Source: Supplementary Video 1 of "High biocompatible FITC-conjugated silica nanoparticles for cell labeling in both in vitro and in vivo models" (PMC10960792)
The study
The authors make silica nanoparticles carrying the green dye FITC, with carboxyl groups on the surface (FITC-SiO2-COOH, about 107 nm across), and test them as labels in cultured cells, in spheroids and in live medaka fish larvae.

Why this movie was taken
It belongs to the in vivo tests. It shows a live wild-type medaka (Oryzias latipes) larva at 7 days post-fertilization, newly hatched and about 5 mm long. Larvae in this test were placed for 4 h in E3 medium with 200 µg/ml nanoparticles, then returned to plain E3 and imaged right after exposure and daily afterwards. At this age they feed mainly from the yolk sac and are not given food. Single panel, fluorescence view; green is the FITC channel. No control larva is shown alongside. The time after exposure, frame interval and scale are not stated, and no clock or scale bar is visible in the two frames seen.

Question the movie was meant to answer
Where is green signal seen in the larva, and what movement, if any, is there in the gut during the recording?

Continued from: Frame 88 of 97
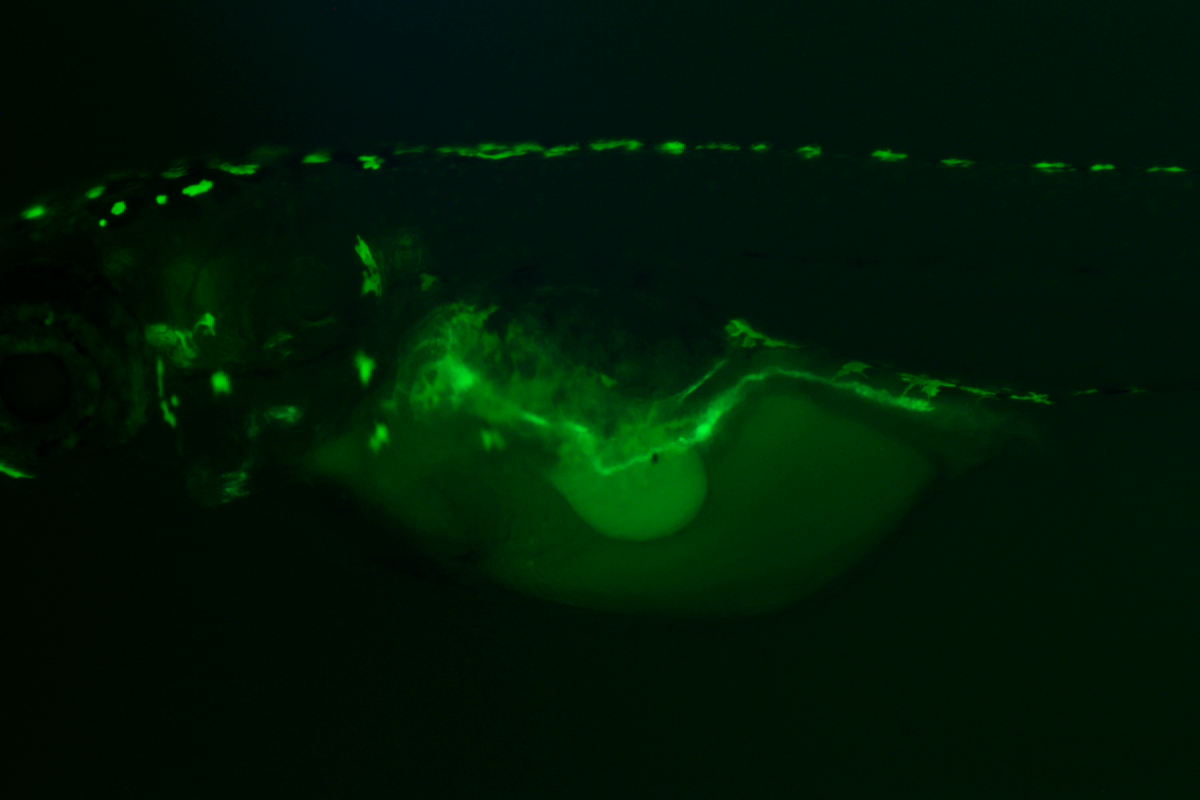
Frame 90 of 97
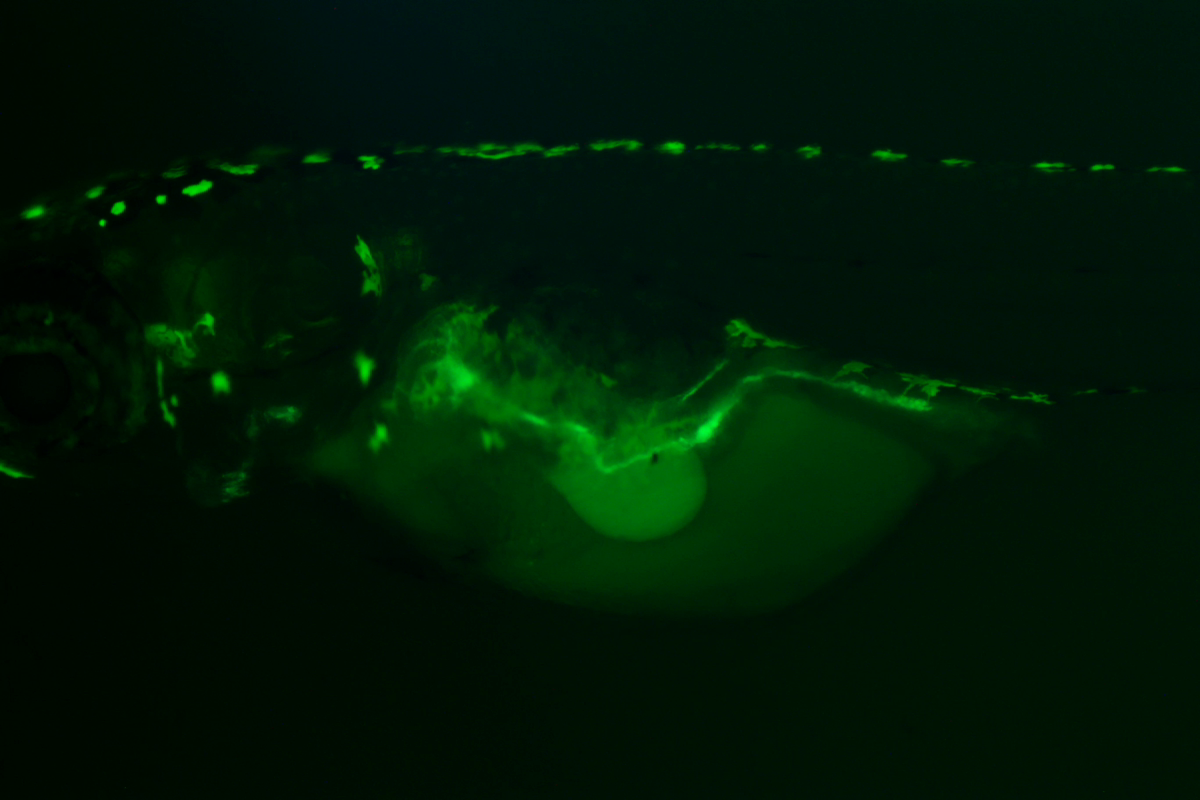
The gut wall is probably squeezing the upper climb and packing its contents headward, continuing what began in the last interval. The neck between the labelled block and the bend slims and dims over both steps, leaving the short segment just below the bend as a separate piece. Meanwhile the bright focus low on the climb grows into a larger, smoother-edged plug. Loss above paired with gain below is what circular muscle closing on a mobile suspension would produce, and it fits a simple tilt or focus change less well, though a rolling tube could still contribute.

The pigment cells above and the spot on the oil droplet stay put, and the bend barely moves, so this is mostly a change of calibre. The plug does not visibly pass the narrow stretch below it, and the strand toward the vent does not fill. In larval zebrafish, headward-travelling contractions of the anterior intestine are thought to mix food in place of a stomach [PMC7859111]; similar activity is possible here, but no complete headward wave is seen.

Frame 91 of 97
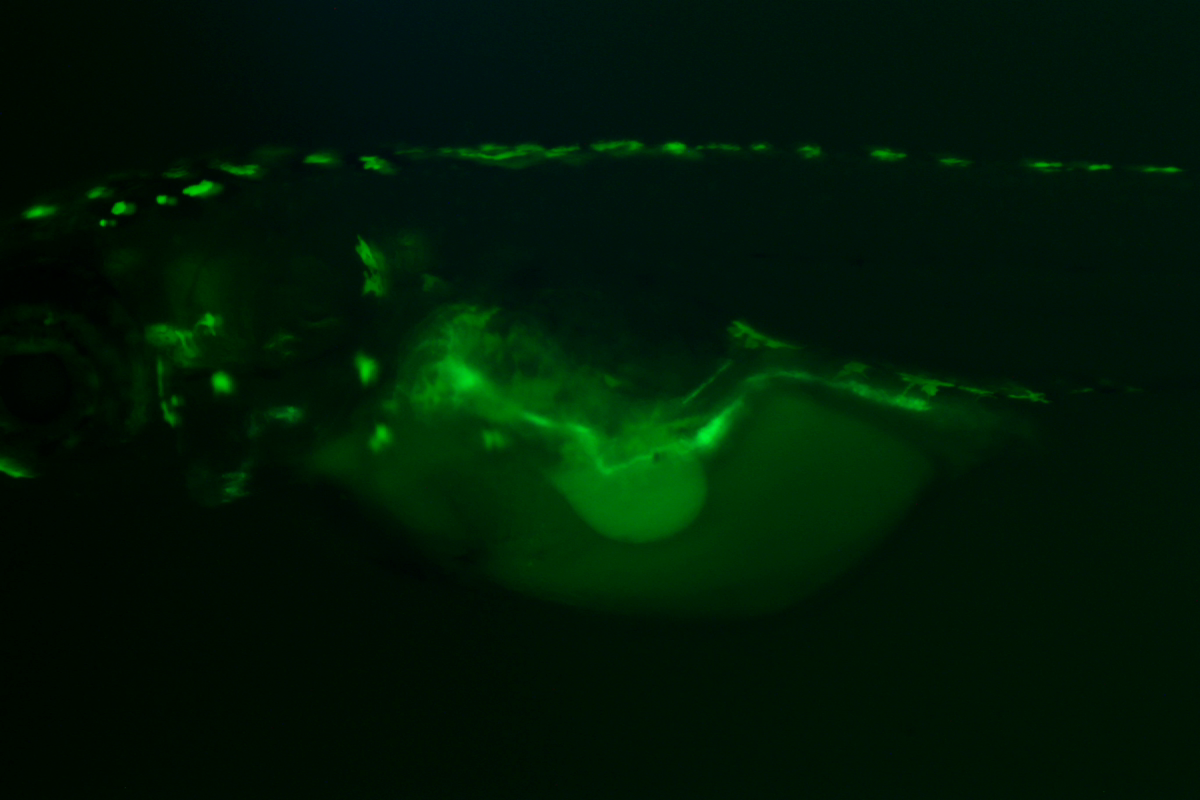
The larva probably twitches its trunk again, so little in this step can be credited to gut muscle. Pigment cells from the head along the dorsal midline gain smeared or ghosted edges, the cells above the bend and the thin strand beside the climb soften too, and the dark spot on the oil droplet partly washes out. Head and abdominal cells shift toward the vent while midline cells toward the tail shift toward the head, so the trunk between them bends or foreshortens. Trunk muscle would do this; a nudge to the dish would move them all together, and gut contraction would not move them.

The labelled plug looks broader and smoother, and the short segment below the bend dims into its surroundings. Motion blur would produce both, so neither is safe evidence of further squeezing or relaxation. The plug's brightest part stays low on the climb and a weak stretch still separates it from the bend, so the jolt has not visibly undone the headward packing or driven contents toward the vent.

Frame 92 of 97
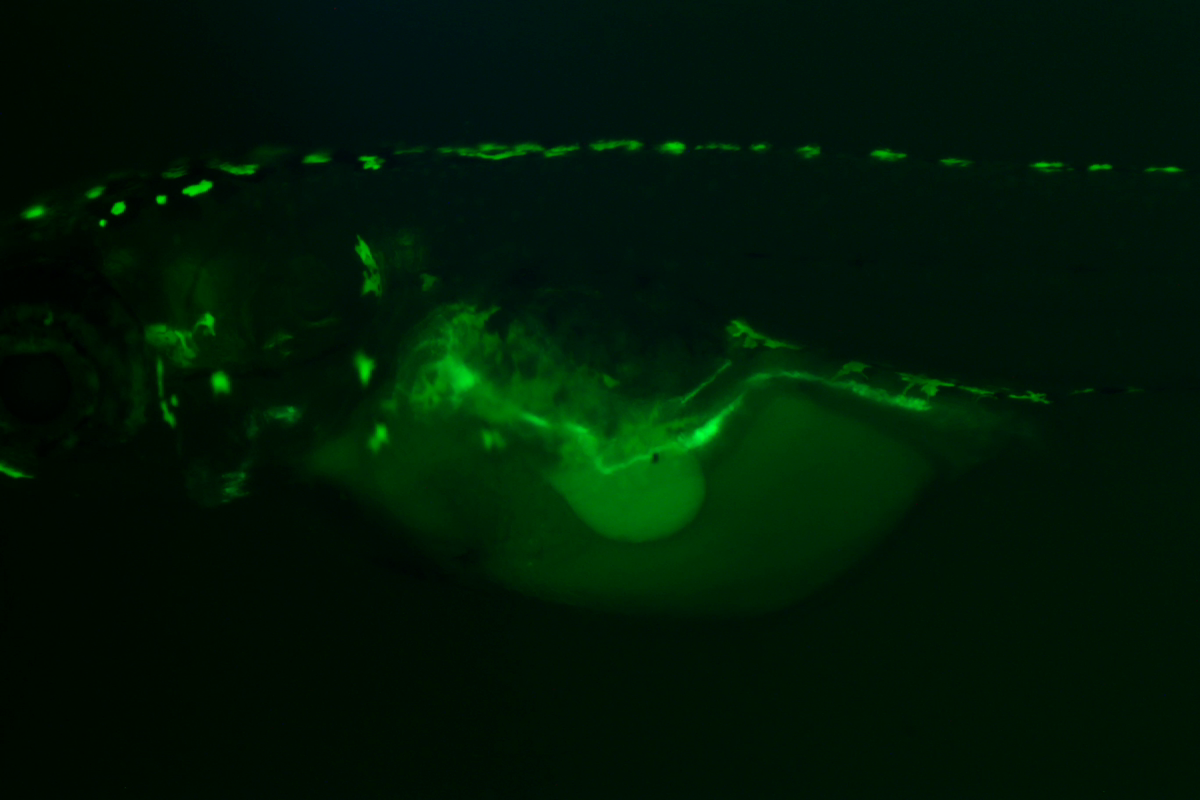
The gut wall probably keeps squeezing the climb from above, and its contents now push headward past the narrow stretch that had held them. As the larva settles from its twitch, pigment cells and the spot on the oil droplet sharpen; the head cells return to where they were before it, while those toward the tail remain drawn slightly headward. The labelled plug changes by more than that: its upper part tapers into a thin neck, while its lower end spreads as a fainter, uneven tongue to the edge of the oil droplet, nearly joining the line that crosses it.

Circular muscle closing above while the wall below relaxes would drive a suspension this way. Regained sharpness could explain much of the slimming but less readily the added headward reach, although tilt remains possible and the blur may have hidden when it began. This is short retrograde movement, consistent with mixing; the brightest part of the plug has barely moved, and the strand toward the vent does not fill.

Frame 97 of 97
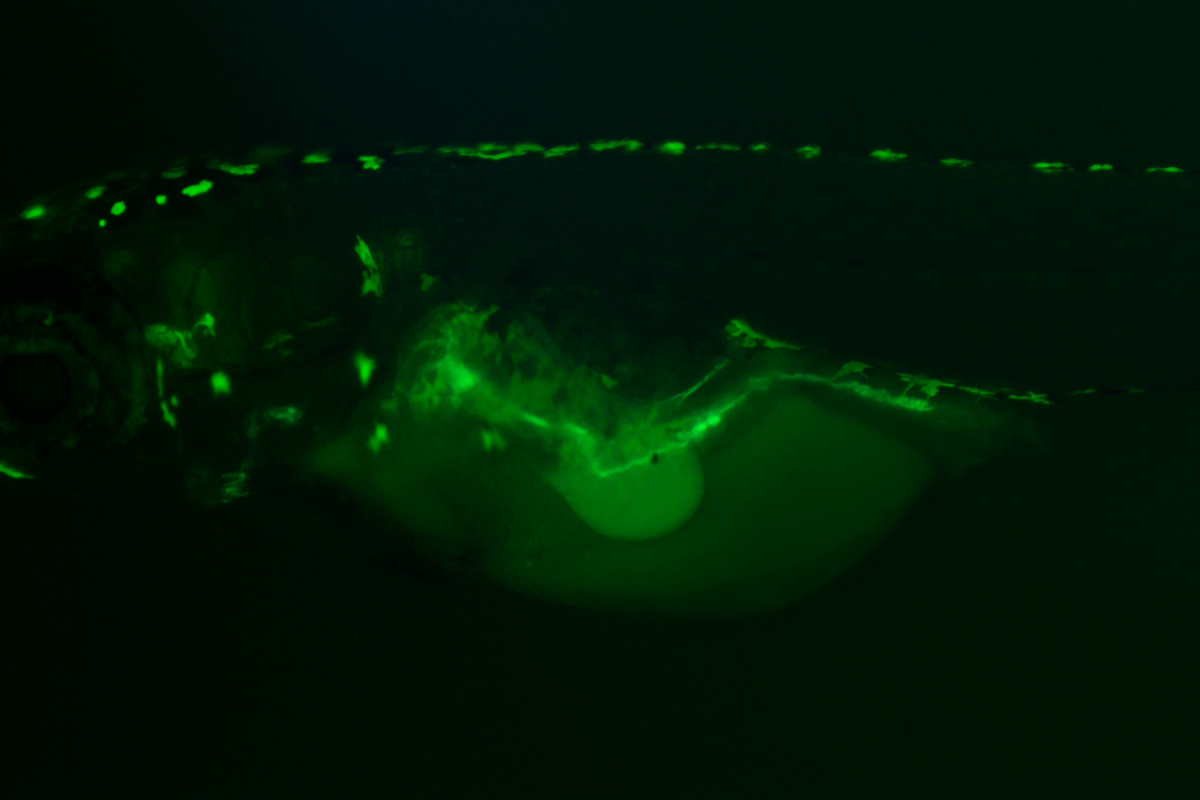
The gut wall probably relaxes above the plug, and the packed contents disperse within the climb instead of continuing headward. Over several steps the plug slims and breaks into two small foci, the brighter one slightly nearer the bend. The neck above regains a little diffuse signal, and the short segment under the bend spreads into a dim patch. These gains are smaller than the plug's loss and nothing brightens elsewhere along the gut, so tilt or a change of depth must also contribute. The bend sags, as at the start of the two earlier dips, but the recording ends before a third could pass along the strand. The pigment cells and the spot on the oil droplet hold their places.

The line over the droplet shows no gain of content, so the headward push in my last note was at most brief, and the strand toward the vent still does not fill. Across the recording, label follows the gut's course, and the wall twice passes a small dip toward the vent before springing back. Contents move to and fro without net transport, which suits mixing. Without a control larva, the yolk, oil droplet and pigment-cell signals cannot be assigned to nanoparticles.

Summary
This larva's gut runs from the foregut over the oil droplet and yolk to the vent, and its wall muscle probably kneads the contents before any food arrives. The FITC signal follows that course, most likely as particles in the lumen. From frames 10 to 18 the bend over the yolk buckles and moves toward the vent, and a dip then travels along the hind gut, reaching the far strand by frame 25 before the tube springs back. A second, weaker dip starts from the sagging bend at 46 to 48 and fades along the strand by about 53. By 82 the gut nearly resembles frame 1. From 82 to 90 the climb shortens from both ends while contents pack headward into a plug, which by 97 has broken into two small foci. Brief whole-body movements occur at frames 9, 16 to 17, 22 to 23 and 91; at 17 and 91 the trunk bends or foreshortens, so they are probably twitches. Gut movement exceeds them, and the second dip and the shortening occur without one.

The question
The movie answers this partly. Signal lies along the gut, in the foregut region, over the oil droplet, up the climb and toward the vent (frames 1 to 97), and more weakly in the yolk and droplet. Patches on the head, dorsal midline and abdominal wall look like pigment cells; medaka leucophores do fluoresce on their own [PMC7593555]. Without a control larva, none of these signals can be firmly assigned to nanoparticles, and lumen cannot be separated from epithelium. Local gut movement is clear but small: the bend shifts by two to three tube widths at most, and the dips are under one. A wall displacement travels toward the vent twice (17 to 25, 47 to 53); muscle as its cause is probable. Headward packing (88 to 92) is suggestive. No net transport is shown: the strand toward the vent brightens only briefly. Rates cannot be given without a frame interval.

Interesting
First, the two dips peak at the bend 30 frames apart and travel at the same pace, and a third sag is beginning when the recording ends. This could be a slow rhythm of weak contractions; two full events cannot establish one. Confidence is moderate for the travel and low for the rhythm. Longer, timed recordings with space-time maps of the gut wall, with and without a muscle or enteric nerve blocker, would test it.

Second, the yolk crest and oil droplet deform together with the gut (15, 46, 58, 88). Opposite ends of the gut segment converging (15, 88) favour gut muscle pulling, but yolk movement is not excluded. Tracking both surfaces at high speed, while blocking gut contraction, would show which leads.

Third, a thin strand beside the climb slides with the gut and slims, fades and lengthens reversibly (1, 21, 34, 52, 97). The paper's 11-day larva shows a similar strand in the same place, so it is probably a regular structure: another gut fold, a duct or an organ edge. Light-sheet imaging with an epithelial marker, plus unexposed larvae, would identify it and show whether it carries nanoparticles.

